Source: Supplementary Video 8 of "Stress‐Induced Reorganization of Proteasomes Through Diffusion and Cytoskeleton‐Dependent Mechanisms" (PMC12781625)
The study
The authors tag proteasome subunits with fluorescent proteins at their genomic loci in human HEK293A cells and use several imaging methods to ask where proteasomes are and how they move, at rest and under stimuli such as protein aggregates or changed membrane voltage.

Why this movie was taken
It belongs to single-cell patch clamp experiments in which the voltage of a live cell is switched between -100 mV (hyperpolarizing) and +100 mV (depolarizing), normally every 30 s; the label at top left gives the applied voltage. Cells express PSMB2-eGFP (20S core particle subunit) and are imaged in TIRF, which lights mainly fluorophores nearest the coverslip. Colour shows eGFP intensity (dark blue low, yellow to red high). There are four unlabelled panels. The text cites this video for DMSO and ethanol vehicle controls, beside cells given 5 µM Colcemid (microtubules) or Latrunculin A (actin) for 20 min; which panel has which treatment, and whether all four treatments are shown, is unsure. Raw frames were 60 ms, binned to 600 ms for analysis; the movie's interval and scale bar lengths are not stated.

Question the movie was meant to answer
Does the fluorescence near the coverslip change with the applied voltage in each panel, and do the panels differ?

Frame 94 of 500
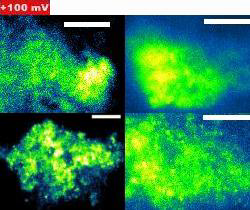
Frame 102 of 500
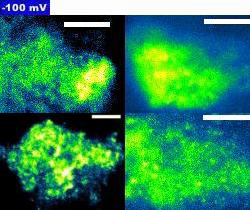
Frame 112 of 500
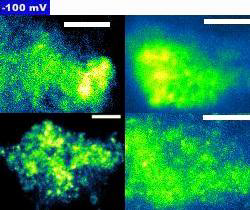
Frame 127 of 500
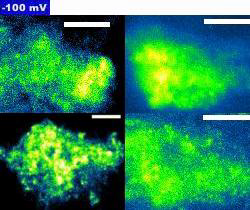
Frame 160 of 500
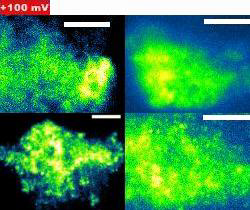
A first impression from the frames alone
A rounded proteasome-poor zone fills and reopens with each voltage cycle. Seen: the zone becomes nearly invisible late in +100 mV steps (frames 94-100, 186-200, 385-400) and reopens at -100 mV (115, 229-257, 314-328, 428-457), always in the same place. Inference: an organelle would not be expected to vanish and return with voltage, so the zone may be a raised membrane dome that settles at +100 mV, or an organelle pushed toward and away from the basal membrane.

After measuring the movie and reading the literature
Voltage reshapes one cell's underside, shrinking a hole
In one of four voltage-clamped cells, a dim round patch about 2 µm wide (assumed scale) got smaller late in all five positive voltage steps while light spread at the cell's upper edge, but the patch never vanished and whether the cell changed shape was not tested.

What could not be tested comes first. There is no membrane label, height measurement, volume marker or raw intensity, and the panel's treatment is unknown. Everything below is one cell out of four panels, over five voltage cycles.

The lower-right cell has a round patch poor in PSMB2-eGFP beside its bright band. The first reader saw it fill late in +100 mV steps and reopen at -100 mV. It does not vanish: it is at the same place in all twenty 25-frame means. Single late frames lose it to noise and to contrast that fades as background rises from about 38 to 85 units.

Its size does cycle. Area falls in five of five cycles to 51-86% of the late -100 mV value, for all thresholds and after registration; a second metric gives four of five. Raw brightness of the patch rises in five of five, but in only three of five after subtracting the background change. Its surround rises as much, its depth does not cycle more than control discs, and adding uniform light or blurring the image gives most of the area loss. So the patch is being brightened along with its neighbourhood; it is not a special site.

The stronger signal is at the upper edge. That strip brightens in five of five late +100 mV periods, and the thresholded edge moves out by about 5-11 pixels while the lower edge holds. Brightening alone can move such a threshold. Total footprint rises in four of five. In the same cell the lower band behaves as the paper says, rising at -100 mV and falling at +100 mV. The response is therefore regional, with opposite signs on two sides.

I infer that one side of the underside settles or spreads toward the glass at +100 mV, at even odds. Proteasome redistribution, a local pull by the pipette and defocus remain open. Ion and water flux under the clamp currents of Figure S8 is a possible cause; theory links volume to voltage through chloride.

Elsewhere there is no clear match. One of eight dim spots in Video 6 shrinks in five of five cycles and its footprint grows slightly, on drifting baselines. The eGFP-USP21 control has no drive-locked signal above off-period level.

The paper plots whole-cell intensity (Figure 3) and says no morphological change was noticed. The zone and edge are not reported there. This is a caution about one cell, not an established finding.

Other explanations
(a) The paper's mechanism, proteasome redistribution without shape change. For: the lower band rises through -100 mV (151 to 165) and falls through +100 mV (165 to 149), which is the paper's stated sign. Against: the upper edge strip does the opposite in the same cell (85-97 at -100, up to 115 at +100). About 0.25.
(b) Focus, TIRF-angle or pipette movement in step with voltage. For: a 3 px blur reproduces the area loss. Against: fine-detail contrast is not consistently lower at +100 mV, specks are visible in the brightened edge, and the change is regional. A local pull by the pipette is not excluded. About 0.15.
(c) Display artefact (bleach correction, fading contrast, noise). For: it explains the apparent vanishing in late frames and part of the brightening (zone minus background is positive in only 3/5). Against: area returns at -100 mV and the rhythm is near the drive period. About 0.1 as whole cause; a certain contributor.
(d) An organelle moved vertically by voltage. Nothing requires it: the zone and its surround change together.

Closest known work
PMC12781625 (source, opened): same clamp and label, whole-cell voltage-linked brightness. Left as new: opposite-sign brightening at one edge and a shrinking dim zone, in one cell.
PMC5420573 (Kay 2017, opened, passages): theory in which steady cell volume depends on transmembrane potential through chloride, and depolarisation draws chloride in. It has no voltage steps, imaging or adhesion footprint; what is left is a possible, untested example.
PMC7815909 (abstract only): a height-imaging method that could test this.
Voltage-induced membrane movement in HEK cells by AFM is recalled from memory and was not found by search; a lead only.

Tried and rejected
Complete disappearance of the zone: rejected. A zone-specific depth cycle: rejected, within control discs. Whole-panel drift: too small. Surroundings merely fading: not supported, as raw zone brightness rises 5/5, but only 3/5 after background subtraction. My first statement that no other dim spot cycles was too strong: one Video 6 spot does so in 5/5. My first statement that the cell contradicts the paper's sign was too broad: the lower band agrees with it and the upper edge does not. Panel identity from drive-locked amplitude (lower-right 6.97) is only suggestive.

